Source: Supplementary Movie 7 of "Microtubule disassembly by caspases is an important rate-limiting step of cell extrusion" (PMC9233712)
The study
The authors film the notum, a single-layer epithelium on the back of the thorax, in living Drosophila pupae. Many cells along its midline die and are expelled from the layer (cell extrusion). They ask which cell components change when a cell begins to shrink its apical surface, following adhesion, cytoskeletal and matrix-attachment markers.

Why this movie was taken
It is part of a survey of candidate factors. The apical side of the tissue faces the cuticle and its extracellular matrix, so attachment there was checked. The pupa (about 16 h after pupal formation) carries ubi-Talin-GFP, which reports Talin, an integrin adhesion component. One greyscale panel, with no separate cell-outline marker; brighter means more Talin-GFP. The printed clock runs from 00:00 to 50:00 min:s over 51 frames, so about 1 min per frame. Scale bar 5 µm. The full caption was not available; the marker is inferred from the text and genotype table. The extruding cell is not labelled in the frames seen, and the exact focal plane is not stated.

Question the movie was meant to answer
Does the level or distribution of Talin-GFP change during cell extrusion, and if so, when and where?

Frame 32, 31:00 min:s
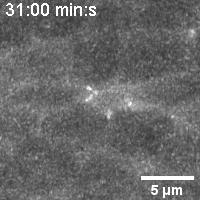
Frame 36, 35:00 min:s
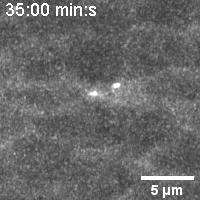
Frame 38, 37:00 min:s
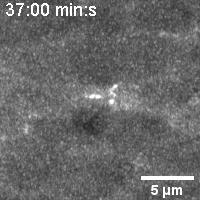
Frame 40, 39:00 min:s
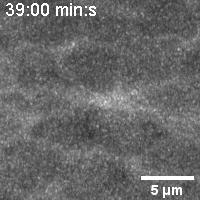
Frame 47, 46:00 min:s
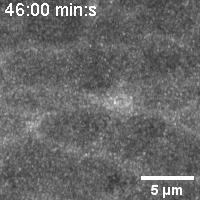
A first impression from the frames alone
Talin clusters intensify as the cell's area starts to fall, then dissolve while it stays small. Seen: clusters are brief and mostly weak until 28:00. From 29:00 the spindle carries brighter, more numerous clusters: a spot at 30:00, a fork at 31:00, two compact bodies at 34:00-35:00, and a chain plus bar at 37:00. They are nearly gone by 39:00, and another very bright spot appears at 42:00 and is gone by 44:00. The notes put the Talin-rich area at about 20, then 13.5, then 9 µm², falling in two steps that overlap these episodes. Inference: Talin could be recruited by pulses of apical contraction, and attachment may form and break during constriction. That differs from loss of anchorage before constriction. Neighbours also cluster Talin, so any difference is one of strength and duration, not an on/off switch.

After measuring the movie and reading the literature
Matrix-anchor protein clusters in an almost-expelled dying cell
In the one dying fly cell that can be examined, the matrix-attachment protein Talin gathers into bright clusters for about ten minutes around the time the authors say the cell leaves the layer, then disperses; the cause is untested and other dying cells could not be checked.

Limits first: this is one cell in one Talin movie. No myosin, integrin or membrane marker is present, so cause and location within the cell are untested, and minute-by-minute coupling to area loss was tested and not found.

Talin links integrins to actin. The authors filmed it to ask whether dying notum cells loosen their hold on the matrix as they begin to shrink, and reported no change at onset.

The clusters are real. In the central spindle-shaped cell, bright Talin bodies persist from frame 30 to 39. Of 50 linked cluster events in the field, this is the largest: nearly six times the next, and over ten times the largest outside the cell. Mean load is about seven times that of frames 1-28. Equally bright single spots occur in neighbours, and the spindle, the most Talin-rich cell, also clusters early on, so only amount and persistence are unusual. At the peak about a quarter of the above-background Talin is in clusters while the diffuse level is nearly steady, which suggests gathering of existing protein. Field brightness is flat, and contrast around the cell does not follow the clusters, so defocus is unlikely.

The first reading's timing needs correcting. Supplementary Figure 2f shows this same cell, and its t=0 panel, defined as termination of extrusion, matches movie frame 37. The clusters thus peak around the end of extrusion, not as shrinkage starts; 9-20 minutes before the end, load is low. This agrees with the authors' statement about onset and falls in the final ten minutes, when they report actin, myosin and Rho enrichment in other cells. One caution: the Talin-bright patch persists for 14 minutes after their t0, so it does not measure apical area.

My preferred explanation, at about 55%, is clustering tied to the end phase of extrusion in this cell, possibly through tension. Against the tension part, actin and myosin stay bright at the closure point while Talin clusters vanish, and a smaller burst comes 4-7 minutes after t0. The main rival is strong chance flicker in a Talin-rich cell.

The paper pictures the clusters but does not describe or plot them. The nearest outside result I opened is Talin-linked basal adhesion kept in dying fly leg cells; what remains new is the brief late burst, seen once. Scoring the authors' other 14 Talin cells, aligned on termination, would test it.

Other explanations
1. Chance or cell-specific flicker: a Talin-rich cell that clusters often, once very strongly. For: 21 of 50 events are in this cell, many long before the end, and neighbour spots are equally bright. Against: the largest event is nearly 6 times the next. One chosen cell cannot settle it. About 28%.
2. Local focus or plane choice: 3 planes are maximum-projected on a locally chosen surface, nominally from E-cad, which this genotype lacks. Tested in a check: surrounding contrast and edge step do not follow the clusters. Movement of clusters in depth within the cell remains possible. About 10%.
3. Recruitment by each contraction pulse (first reader): area falls during the main event and partly rebounds afterwards, but correlation is about zero and the last fall (frames 45-47) has no clusters. Not supported; about 4%.
4. Recruitment at the start of constriction (first reader's title): on the authors' clock the clusters come at the end. Yet the bright patch still covers about 11 µm² 14 min after their t0, so patch area is not apical area or t0 is uncertain. About 3%.
5. Endocytic or apoptotic aggregates, or clusters in neighbours at the shared border: cluster centres lie 0.2-0.9 µm inside the bright patch, which favours the cell but, without a membrane marker, excludes neither.

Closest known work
PMC9233712 (source, opened): same cell; Talin clusters pictured at t0, not discussed; late actin, myosin and Rho rise described.
PMC6658619 (nearest outside paper, opened at the Talin passages): dying fly leg cells keep Talin-linked basal adhesions in early apoptosis, which stabilise the nucleus. Same: Talin adhesion in dying, force-bearing epithelial cells. Differs: basal, leg, a still view of retained Talin rather than a timed burst. Left as new: the timing, short life and dispersal of clusters in a notum cell, seen once.
PMC4728319 (opened at search words): αPS3/βPS integrin becomes apically enriched in follicle cells engulfing dying germline and needs Talin. Differs: the engulfing cell, not the dying one.
PMC8414885 (opened at search words): review of apical integrins; the passages returned held only references.
PMC12402285 (opened at search words): amnioserosa delamination and myosin; search words matched only its reference list.
PMC10958205 and PMC11961693 (not opened; abstract openings only): notum basement membrane; basal folding after loss of matrix adhesion.

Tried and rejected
Coupling to area loss: six spot-free segmentations, lags -6 to +6, circular-shift null; nothing consistent. Global brightening, bleaching, repeated frames: rejected. Local defocus around the cell: rejected. Rise shared by neighbours: rejected with 72 overlapping windows and with linked events. Myosin and actin movies: a fixed, not drift-corrected disc at the final hot spot; myosin ratio 1.18-1.50 then up to 1.90, actin 1.10-1.71 for most of the movie then 2.6-2.8, so it supports late enrichment only. E-cad movie opened but not measured. Figure panels matched by eye, good to about 1 min: by the figure's clock frame 1 would be -36, yet it is labelled -37.

